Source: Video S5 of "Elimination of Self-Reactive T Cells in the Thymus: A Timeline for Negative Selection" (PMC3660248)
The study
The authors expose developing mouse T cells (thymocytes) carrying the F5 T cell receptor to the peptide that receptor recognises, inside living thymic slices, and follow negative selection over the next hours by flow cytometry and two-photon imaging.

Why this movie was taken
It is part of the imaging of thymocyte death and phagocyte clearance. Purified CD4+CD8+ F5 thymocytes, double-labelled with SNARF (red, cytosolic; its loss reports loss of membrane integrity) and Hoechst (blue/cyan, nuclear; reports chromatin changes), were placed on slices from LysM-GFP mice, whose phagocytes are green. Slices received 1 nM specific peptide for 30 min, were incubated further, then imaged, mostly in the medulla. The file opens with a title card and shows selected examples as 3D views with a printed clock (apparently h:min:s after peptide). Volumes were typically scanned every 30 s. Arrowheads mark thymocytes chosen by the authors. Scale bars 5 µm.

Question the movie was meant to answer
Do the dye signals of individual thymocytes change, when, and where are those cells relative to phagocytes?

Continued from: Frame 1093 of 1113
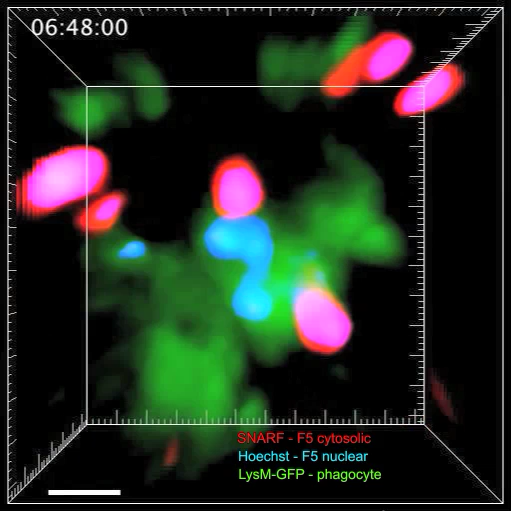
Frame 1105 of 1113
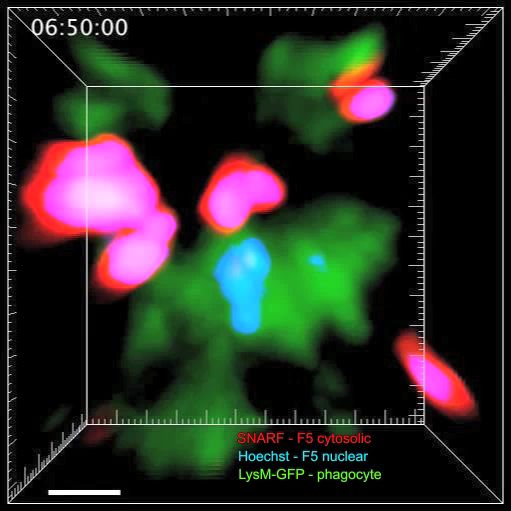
The phagocyte keeps its Hoechst-bright meals, while the thymocyte that had come against its flank is no longer there. The newcomer was probably released or crawled on: a slender, SNARF-bright thymocyte now lies about 8 µm farther out, a distance a migrating thymocyte can cover in two minutes. That could be a different cell, since a faint SNARF signal was already near there. Rapid uptake is less likely, because no new large Hoechst body appears at the contact site, only a small spot much like those seen there before. This favours a transient stop over the capture I had considered.

The chain of remains draws together into one connected mass about 6–7 µm long, without clear evidence of digestion. The SNARF-bright thymocyte above it becomes two-lobed, by bending or because another cell joins it, yet remains outside. Several SNARF-bright thymocytes crowd together farther along the phagocyte's edge, probably by migration. The phagocyte thus appears to retain corpses while intact thymocytes come and go.

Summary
In negative selection, a thymocyte that binds self-peptide too strongly is committed to apoptosis, and phagocytes clear the corpse. Here four chosen F5 thymocytes, each beside a LysM-GFP phagocyte while still SNARF-bright, went on to lose that dye between about 6.5 and 11.5 hours on the printed clock. The first compacted and was wrapped from 8:31:30, losing SNARF by about 8:35:00. The second shrank, was drawn some 8 µm onto a phagocyte, and lost its remaining SNARF between 7:54:30 and 7:55:00 as GFP covered it. The third changed shape reversibly, moved clear and apparently shed a fragment; the remnant overlapped the phagocyte's GFP from 11:28:00, still SNARF-bright, and lost SNARF by 11:30:00. The fourth separated from a touching thymocyte after 6:26:00, was taken up by 6:36:00 and was SNARF-poor by 6:38:00. Hoechst-bright remains persisted within phagocytes, without clear digestion, while other SNARF-bright thymocytes came and went through 6:50:00. Contact alone thus did not bring rapid dye loss. Phagocytes probably choose thymocytes by death signals these dyes do not report; in similar slices, blocking phosphatidylserine recognition spares self-reactive thymocytes [PMC6957271].

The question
The movie answers partly. SNARF fell within minutes in all four marked thymocytes while Hoechst persisted; SNARF-bright neighbours argue against bleaching. All were beside a phagocyte beforehand (frames 121, 361, 613, 949). The clear loss accompanied or followed capture in all four (frames 205–292, 457–544, 697–925 and 997–1081), although the third dimmed partly while stretching and fragmenting just before. Chromatin condensation is not established, because Hoechst overlaps SNARF and older remains lie nearby. Two-minute sampling in example four, depth overlap and GFP-poor phagocytes limit the order. Four selected deaths cannot show how often, or when after peptide, thymocytes generally die, nor whether phagocytes cause death.

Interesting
1. Membrane failure accompanied or followed capture within minutes in all four examples. The phagocyte may hasten permeabilisation, or may take cells already near rupture; acid could also alter SNARF. The timing is fairly secure, the cause is not. Close coupling of death and uptake is also reported for other self-reactive thymocytes, and phagocytosis promotes their loss [PMC6957271]. Adding a caspase reporter, a phosphatidylserine probe and a pH-insensitive cytosolic protein, then blocking uptake or depleting phagocytes, would separate these.

2. The third thymocyte left its phagocyte, apparently shed a bleb bright in SNARF and Hoechst, and its Hoechst-rich remnant was then taken up. Fragmentation may send parts of one dying cell, including nuclear material, to different places. Confidence is moderate, since the bleb could be a passing cell. Membrane-labelled thymocytes imaged faster, with ROCK inhibition to reduce apoptotic blebbing, would test it.

3. The fourth thymocyte was taken up while two thymocytes that had touched it, its original partner and a later neighbour, stayed SNARF-bright beside the same phagocyte until they became indistinguishable. Uptake may depend on each thymocyte's own death signals. Confidence is moderate for this group, low as a rule. Mixing peptide-responsive with nonresponsive or Bim-deficient thymocytes, and comparing outcomes per contact, would test it.

